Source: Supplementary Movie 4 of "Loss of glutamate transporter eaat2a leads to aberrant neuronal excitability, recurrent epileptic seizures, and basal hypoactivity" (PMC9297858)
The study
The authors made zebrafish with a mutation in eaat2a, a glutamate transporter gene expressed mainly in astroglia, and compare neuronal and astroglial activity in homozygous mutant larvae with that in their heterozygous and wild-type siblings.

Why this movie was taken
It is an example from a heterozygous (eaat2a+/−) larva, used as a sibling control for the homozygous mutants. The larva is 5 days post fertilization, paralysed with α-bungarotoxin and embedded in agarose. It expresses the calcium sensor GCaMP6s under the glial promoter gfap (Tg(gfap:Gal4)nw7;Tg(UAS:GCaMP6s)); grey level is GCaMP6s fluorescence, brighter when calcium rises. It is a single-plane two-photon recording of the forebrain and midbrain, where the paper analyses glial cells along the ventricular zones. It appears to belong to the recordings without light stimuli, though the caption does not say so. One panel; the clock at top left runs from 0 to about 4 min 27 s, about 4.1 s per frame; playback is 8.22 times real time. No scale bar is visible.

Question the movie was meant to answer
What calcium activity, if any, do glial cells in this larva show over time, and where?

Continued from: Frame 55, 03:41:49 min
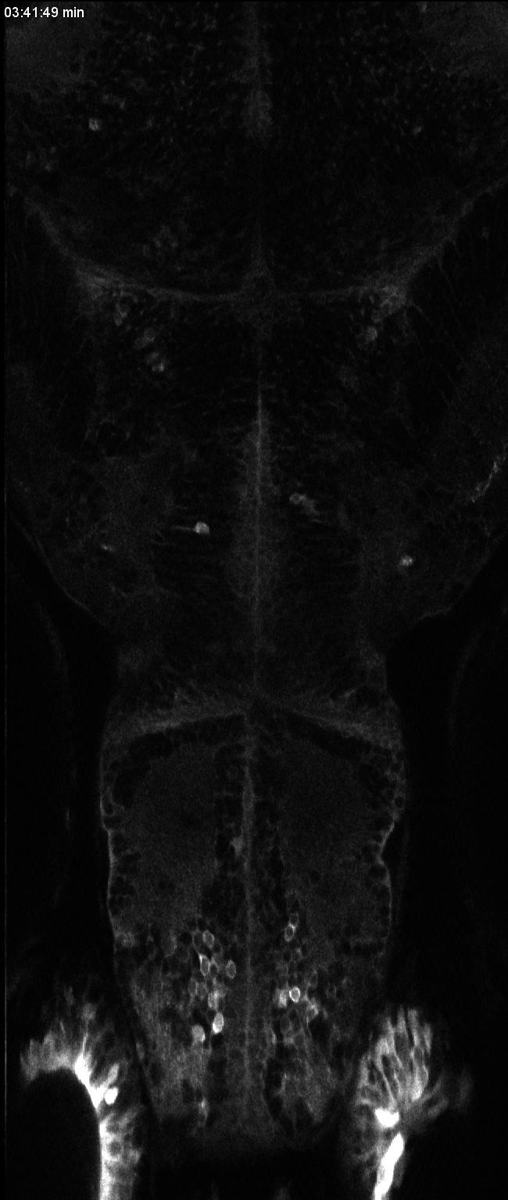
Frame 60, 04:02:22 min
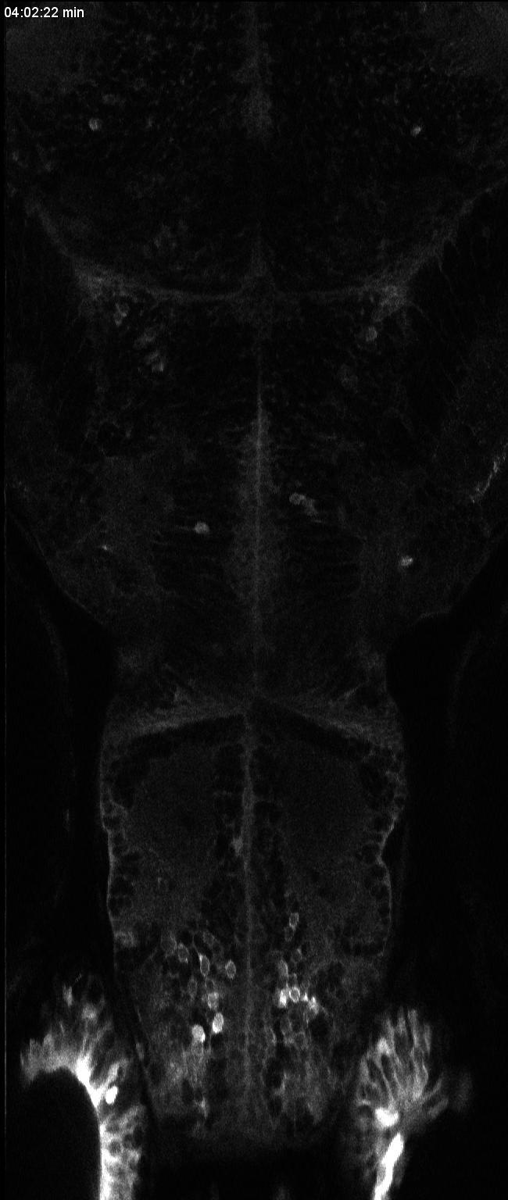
Activity in the anterior forebrain passes between individual cells, while the midline ventricular glia remain near baseline and no wave spreads. In front of the spindle-shaped cell, the rounded cell that had stayed steady strengthens by about 3 min 54 s and nearly matches its bright front neighbour. Across the midline, the medial member of the bright pair strengthens late, while its partner eases. A small group just lateral to the pair also brightens from about 3 min 54 s, and a cell behind it appears by about 3 min 50 s. Local recruitment by shared input is possible.

Of the two adjoining ring-shaped cells farther back, the front one fades, rebounds briefly at about 3 min 54 s and fades again, while the rear one strengthens to a peak near 3 min 58 s, so their earlier joint rise was not lasting coupling.

The lateral diffuse signal beside the first pit wanes while its front medial patch persists. The first pit peaks by about 3 min 50 s to 3 min 58 s and stays bright, suggesting slow recovery, while the second pit keeps declining and the diencephalic cell dims. Diffuse telencephalic signal stays low. Tissue position is steady from frame to frame, so these cell-by-cell exchanges are mostly calcium, though slow depth drift cannot be excluded.

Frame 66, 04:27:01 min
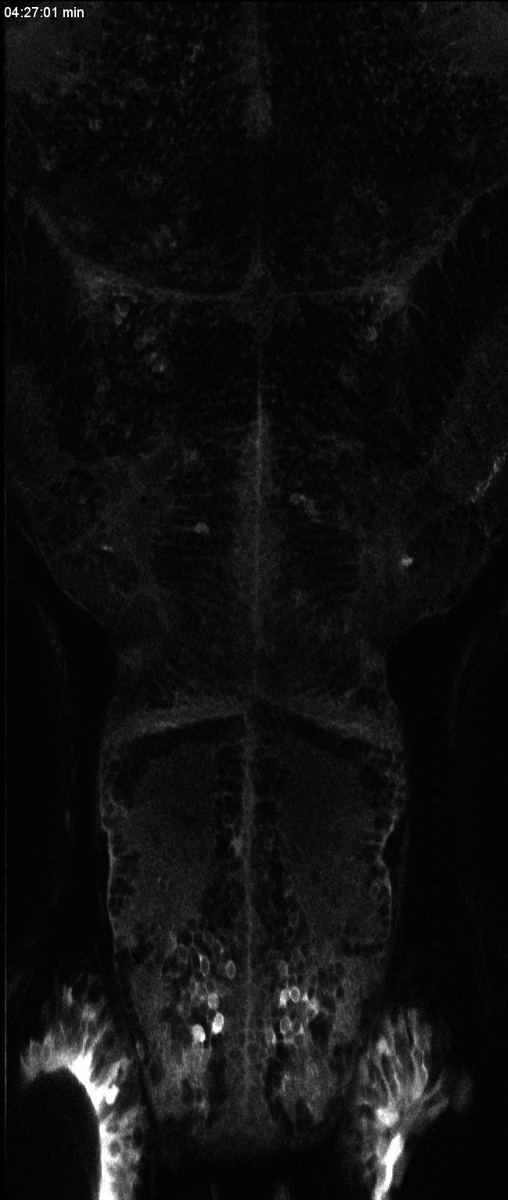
The first olfactory pit brightens a third time as the recording ends, and diffuse activity returns to the brain on both sides, while the midline ventricular glia stay near baseline. The pit had eased slightly; from about 4 min 19 s its rim climbs by about a fifth and its wall less. As before, the lateral bulb territory beside it strengthens slightly earlier, by about 4 min 15 s, though it has begun to ease in the last frame. The lateral territory beside the second pit rises sharply at 4 min 23 s without a surge in its own pit, so bulb activity does not require one.

In the last two frames, diffuse signal also rises by roughly 15 to 40% in parts of the midbrain and diencephalon, and new bright spots and processes appear just behind the telencephalon in the last one. This resembles the brief broad rise early in the recording, but it is cut off, and a change of plane could add to the last frame. Farther back in the forebrain, the lateral telencephalic cluster and the adjoining ring-shaped cells fade. The two bright cells near the spindle-shaped cell persist. Across the midline, ring-shaped cells in front of the bright pair strengthen after about 4 min 19 s.

Over this recording, activity is strongest in olfactory tissue, in cells of uncertain identity. No spreading glial wave appears, but weak or out-of-plane glial signals cannot be excluded.

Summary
Radial astroglia line the brain's midline ventricles and send out fine processes. In other work, such glia clear glutamate and raise calcium when nearby neurons are active. In this larva, the midline glia stayed near baseline for all 4 min 27 s, within about 10%, and the strongest activity was local and olfactory.

Two broader events stand out. Signal away from the midline rose by 30 to 60% across midbrain and diencephalon at about 12 to 25 s. Both telencephalic lobes then brightened together with the bulbs at about 1 min 47 s to 1 min 55 s. A weaker, broad rise began in the last two frames.

Ring-shaped cells in the anterior forebrain brightened on separate schedules, some for seconds and some for minutes. Diffuse bulb signal moved to a lateral territory, first beside one pit (from 1 min 51 s) and then beside the other (from about 2 min 7 s), and later waned and partly returned.

Cells lining the first olfactory pit were bright at the start, dimmed until 1 min 51 s, surged near 1 min 57 s and 3 min 40 s, and were rising again at the end. The second pit surged near 2 min 18 s, peaked near 2 min 57 s and declined slowly. Slow drift in depth may contribute to gradual changes, but not to these quick ones.

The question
The movie answers this partly. It shows no obvious calcium rise in midline ventricular glia and no wave spreading through them: the midline looks similar at 0, 1 min 51 s, 2 min 32 s, 3 min 34 s and 4 min 27 s. In the paper's movie of a seizing homozygous mutant, the same midline brightens about fourfold, so a rise of that size would have been seen here. Activity elsewhere is clear in the midbrain and diencephalon (16 s), telencephalon and bulbs (1 min 51 s) and the two pits (1 min 59 s, 2 min 32 s, 3 min 42 s). The pits lie outside the brain, and in this line labelling away from the midline overlaps with neurons [PMC6707163], so the bulb and diffuse signals may be neuronal. Weak, brief or out-of-plane glial signals cannot be excluded. One heterozygote alone cannot show what losing eaat2a does.

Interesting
Cells lining the two pits surge about 20 to 25 s apart, and the first pit surges again after about 1 min 45 s. Labelled supporting cells may respond to sensory activity or release calcium from internal stores; in mice, they raise calcium in response to ATP, which olfactory neurons can release [PMC3176191]. The surges are convincing, but cell identity and cause are not. Co-labelling supporting cells and sensory neurons, then delivering odours or blocking ATP receptors, would test this.

The lateral bulb territory starts to rise just before the pit on its side at both main surges of the first pit, and partly before the second pit's. A common olfactory drive may reach the bulb first, since the labelled pit cells follow. Confidence is moderate, because frames are 4 s apart and the lateral bulb beside the second pit also rose at the end without its pit. Faster two-sensor imaging of neurons and glia would help.

Touching cells beside the midline act independently: the medial one is brighter at 2 min 32 s, while at 3 min 21 s the lateral one jumps alone. They may receive separate inputs, with little coupling. Independence is fairly secure; identity is unknown. Faster imaging with neuronal and glial markers, then stimulating one cell, would test coupling.

